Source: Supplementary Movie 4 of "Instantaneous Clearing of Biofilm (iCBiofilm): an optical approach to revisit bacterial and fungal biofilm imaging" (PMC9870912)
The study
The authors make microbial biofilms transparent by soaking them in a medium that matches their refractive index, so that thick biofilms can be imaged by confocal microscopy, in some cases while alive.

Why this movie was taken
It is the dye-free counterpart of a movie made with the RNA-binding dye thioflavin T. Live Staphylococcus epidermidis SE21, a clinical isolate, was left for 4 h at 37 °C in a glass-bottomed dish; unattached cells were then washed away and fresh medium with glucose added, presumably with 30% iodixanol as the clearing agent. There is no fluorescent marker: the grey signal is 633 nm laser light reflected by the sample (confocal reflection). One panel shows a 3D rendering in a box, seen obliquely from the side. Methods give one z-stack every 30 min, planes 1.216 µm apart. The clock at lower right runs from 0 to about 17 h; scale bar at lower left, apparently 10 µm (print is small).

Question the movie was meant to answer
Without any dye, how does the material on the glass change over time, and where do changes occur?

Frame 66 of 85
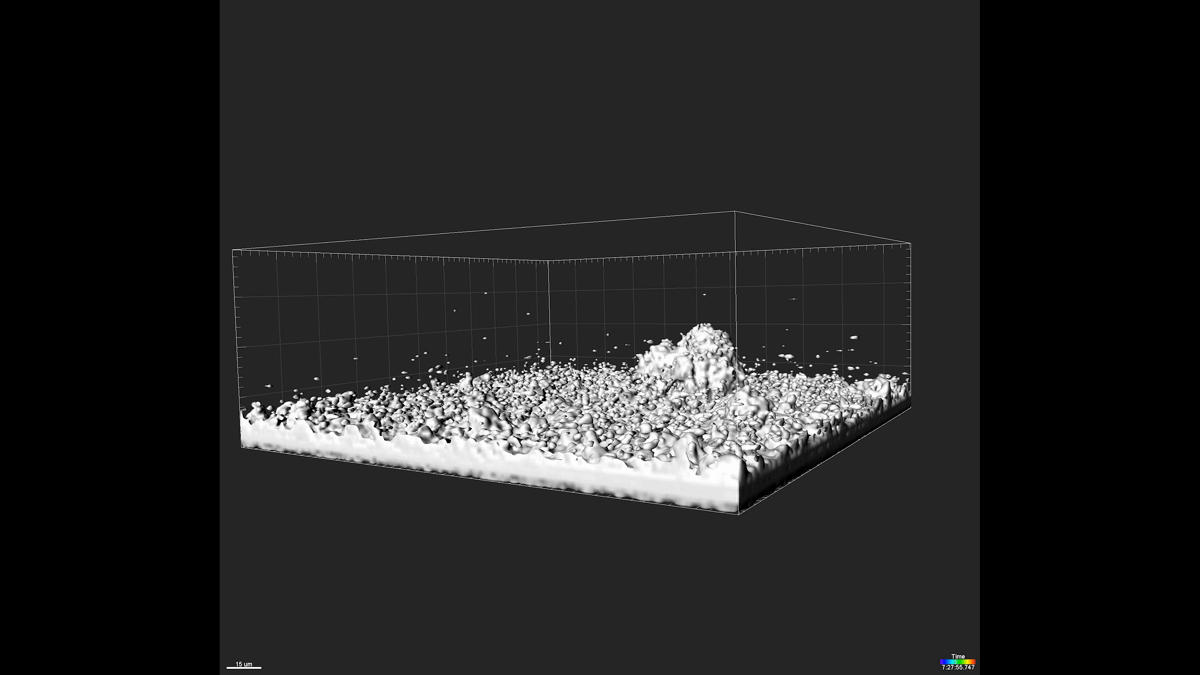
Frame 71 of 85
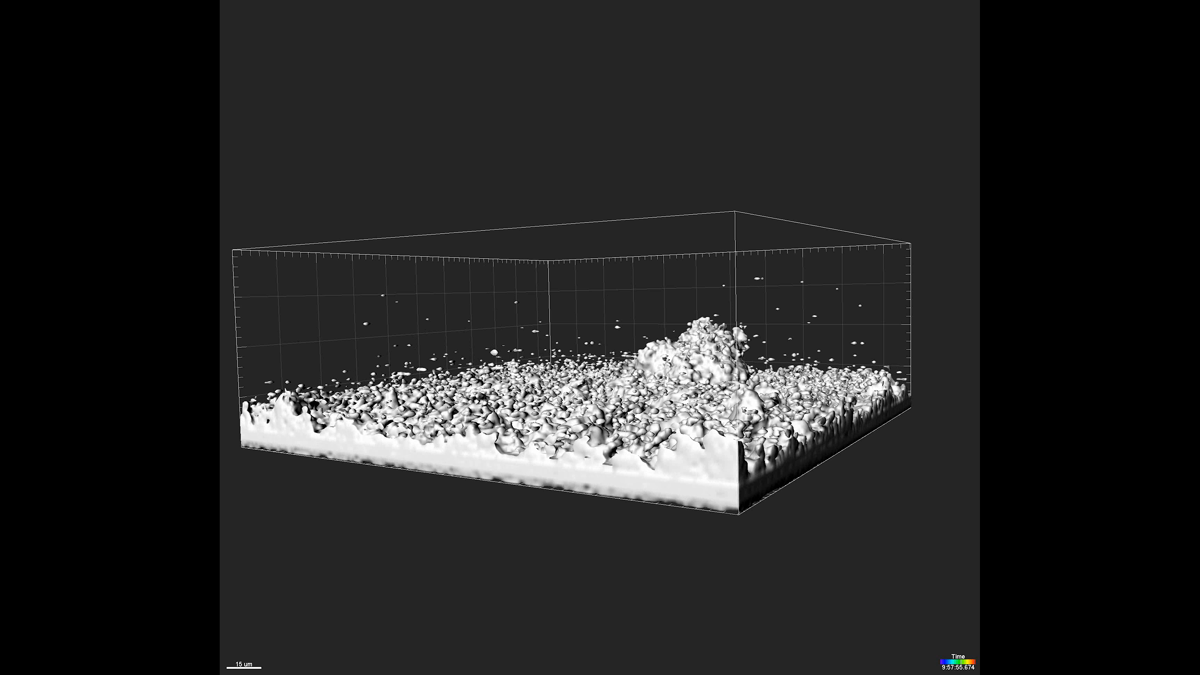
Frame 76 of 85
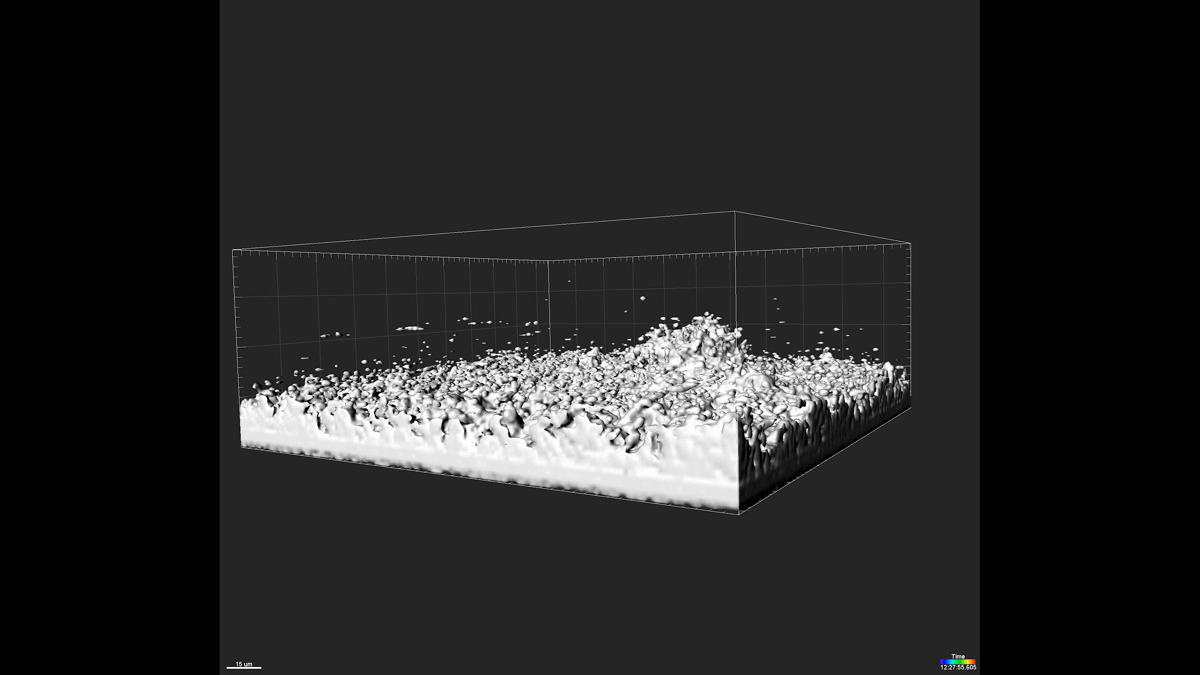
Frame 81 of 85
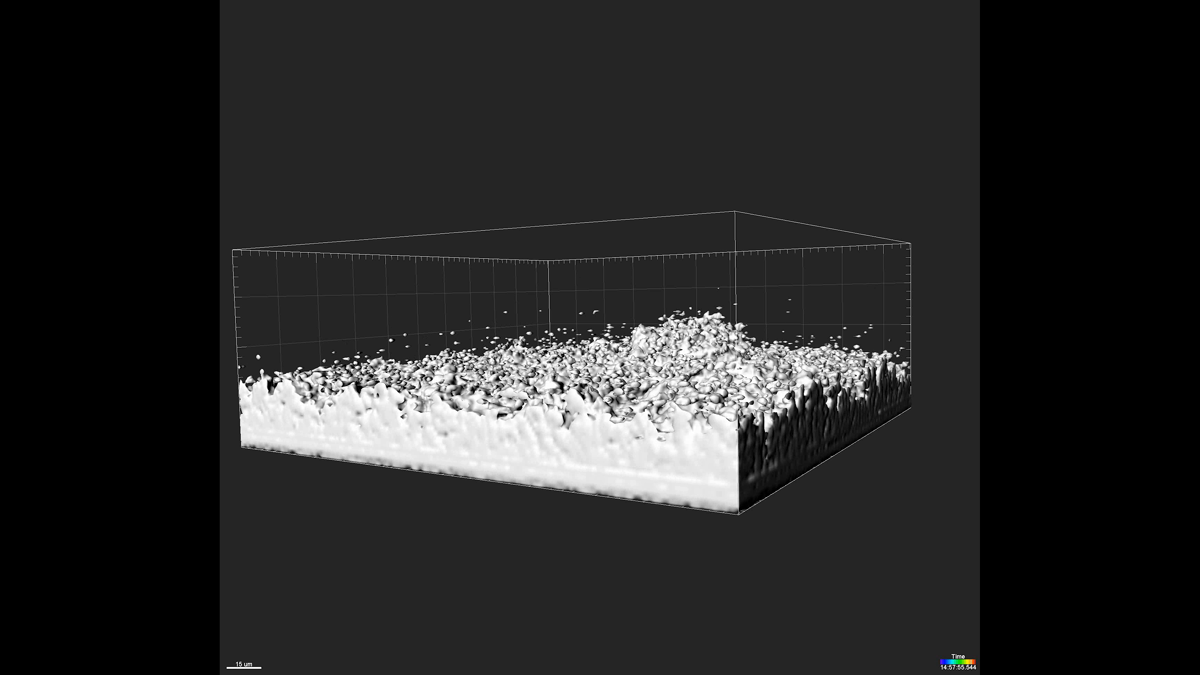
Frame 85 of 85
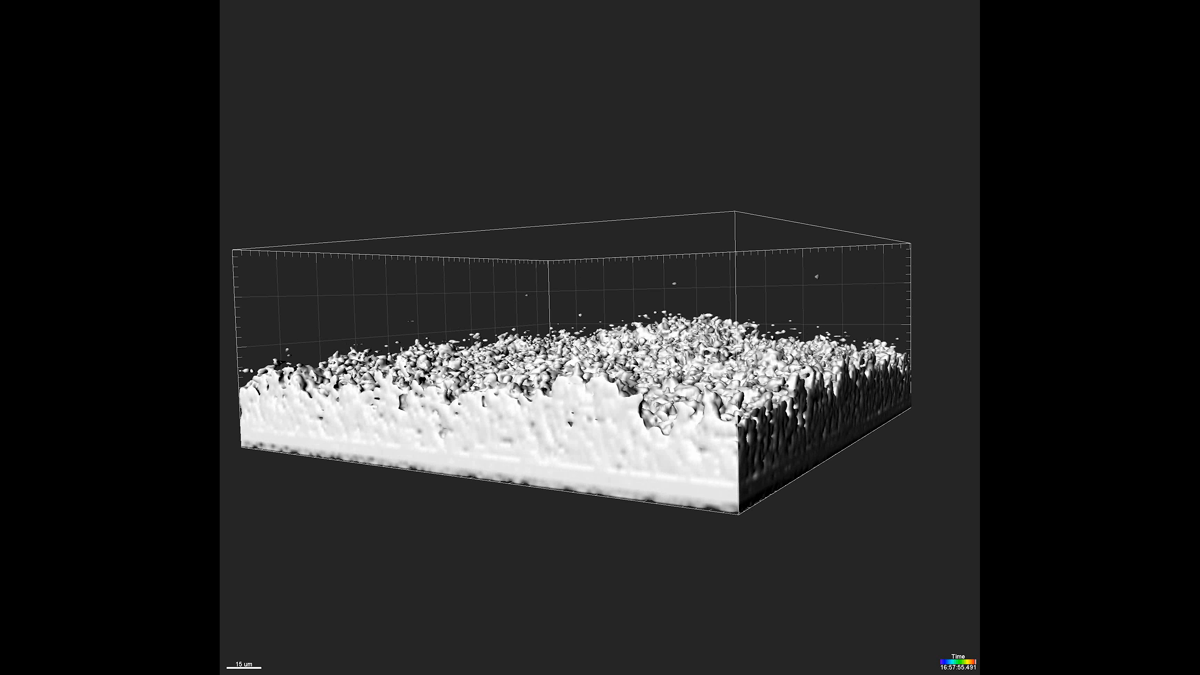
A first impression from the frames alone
The surface levels: peaks slow while low ground catches up, opposite to simple nutrient-limited tower growth. Seen: after about 10 h the tower crest rises very little while the carpet rises faster and absorbs its flanks, leaving a low swell. The stretch at the closest corner, which was the tallest part of the cut edge at 9.5-11 h, also gains little later while neighbouring stretches overtake it. Known: in models where nutrient diffuses from the medium above, peaks are favoured and roughness tends to increase. Inference: two separate early peaks slowing suggests a limit linked to age or height, such as crest shedding, dormancy of old aggregates, compaction, or capture of free cells in low ground. Loss of reflected signal with depth is an alternative, although specks are still detected above the crest.

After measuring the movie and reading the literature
Old bacterial mound stalls while surroundings catch up
In a living Staphylococcus epidermidis film, one tall clump rose quickly for two hours and then only slowly, while the layer around it thickened until the clump was a low swell, a pattern the source paper already describes in words.

No mechanism could be tested here: there are no raw stacks, no growth reporter and one tower. What follows is about heights.

A Staphylococcus epidermidis film was watched for 17 h by reflected light. The first reader saw the surface level out: a tower slows, low ground catches up, and a tall patch at the near corner is overtaken.

I recovered heights by fitting a camera to the drawn box; the fit reproduces the axis ticks. For this tower (1 of 1) the result is real. Its crest climbs from about 34 to 42 µm in two hours, then creeps to about 50 µm by 17 h, at 0.73 µm/h before 10 h and 0.46 after. The carpet does the reverse, 0.56 µm/h over 2-10 h and about 2.1 afterwards by two measures. The reader's timing is wrong. The slowdown is near 2 h, while the carpet is thin, so burial does not cause it; near 10 h the carpet speeds up. The crest point shifts sideways early on, so the first climb may be a new lobe.

The corner patch behaves as described: 19.8, 24.8 and 25.1 µm at 10, 13 and 17 h, against 13.0, 18.3 and 25.8 for most of the edge. It is one patch chosen for being tall. Along the edge, height spread grows until about 10.5 h and does not then fall, and early height does not predict final height, so the negative correlation of height with gain is expected anyway. The tower is levelled; the carpet is not shown to be.

In Movie 5, same strain with a dye, one tower goes from 38 to 44 µm by 4.7 h and pauses to 9.7 h while the carpet catches up. Against a firm limit, it then rises to 55 µm by 24 h while the carpet stops, so levelling ends at about 16 h. Clusters in Movie 3 sink into the carpet by eye. S. aureus MR23 keeps projections by eye.

The likeliest reading, an inference, is ordinary: a dense clump grows mainly at its outer layer while cells fill the glass around it. Vertical slowing with height is established (PMC12247187). Pseudomonas aggregates in flow became protrusions instead (PMC4807362). Shedding, compaction, settling, early rearrangement and signal loss remain open.

The source paper states the main point, that cells proliferate beside microcolonies rather than microcolonies expanding, cites this movie for it, and shows clusters vanishing in Fig. 2f. What is added is the rates and early timing, for one tower. I score it low.

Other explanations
1. Signal loss with depth hides upward growth (about 20% as main cause, more as a contributor). For: one fixed-threshold isosurface of reflected light; crest lumps look finer late. Against: specks above the crest are sometimes still drawn; fluorescence also shows a pause. My texture measure was inconclusive, and MitoTracker is itself activity-dependent and depth-limited. Not excluded.
2. Free cells settle preferentially in low ground (about 15% as main cause; likely contributor). For: the authors report planktonic cells accumulating on glass and on pre-existing biofilm. Against: the flux was not measured, and cells should settle on the tower too.
3. Crest shedding or compaction (about 15%). For: frame-to-frame crest changes of 1-3 µm. Against: no detached piece identified; half-hour sampling could miss it.
4. The first 2 h are the odd part: expansion, arrival of another lump, or rearrangement after the medium change, so there is no later 'stall' to explain. For: the crest point shifts sideways and the tower widens. Not excluded.
5. Regression to the mean. Enough for the corner and the edge-wide correlation; not for the tower, distinct from 0 h.
6. Focus drift. Against: the glass slab stays at the same height in the rectified front wall.

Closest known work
Nearest: PMC9870912 (source; passages and Fig. 2 opened): same strain and movie, same qualitative result. Left as new: only the heights, rates and the 2 h timing for one tower, and that this tower did expand at first.
PMC4807362 (passages opened): P. aeruginosa aggregates in flow cells. Same: aggregate versus surrounding single cells; at low competition aggregates are at a relative disadvantage. Different: species, flow, and aggregate-seeded areas became large vertical protrusions, with height an advantage at high competition.
PMC12247187 (passages opened): vertical growth first scales with height, then slows above a characteristic length. Same: taller sites slow. Different: whole colonies, not neighbouring sites in one submerged film.
PMC12106844 (abstract only): E. coli colonies slow vertically because of vertical nutrient gradients.
PMC4774936 (abstract only): simulations of aggregate spreading and fate.
PMC10079924 (abstract only): smooth versus fingered fronts set by the active layer.
PMC6780892 (abstract only): microalgal biofilm roughness falls during maturation.

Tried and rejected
General levelling of the carpet: rejected, spread does not fall over the last 6 h. Negative height-gain correlation as evidence: rejected, expected from loss of memory, and absent or reversed in other intervals. Texture of tower versus carpet as a test of signal loss: noisy, inconclusive. Specks above the crest: 0-5 per sampled frame, too few for a rate. The smoothed crest value at frame 61 (33.6) is a bad column pick at the box line; the direct value there is 42.6. Cluster heights in Movie 3 and projection heights in Movie 6 were not measured. Movie 5 heights are colour percentiles in fixed windows that come to include neighbouring biofilm, so they are rough.

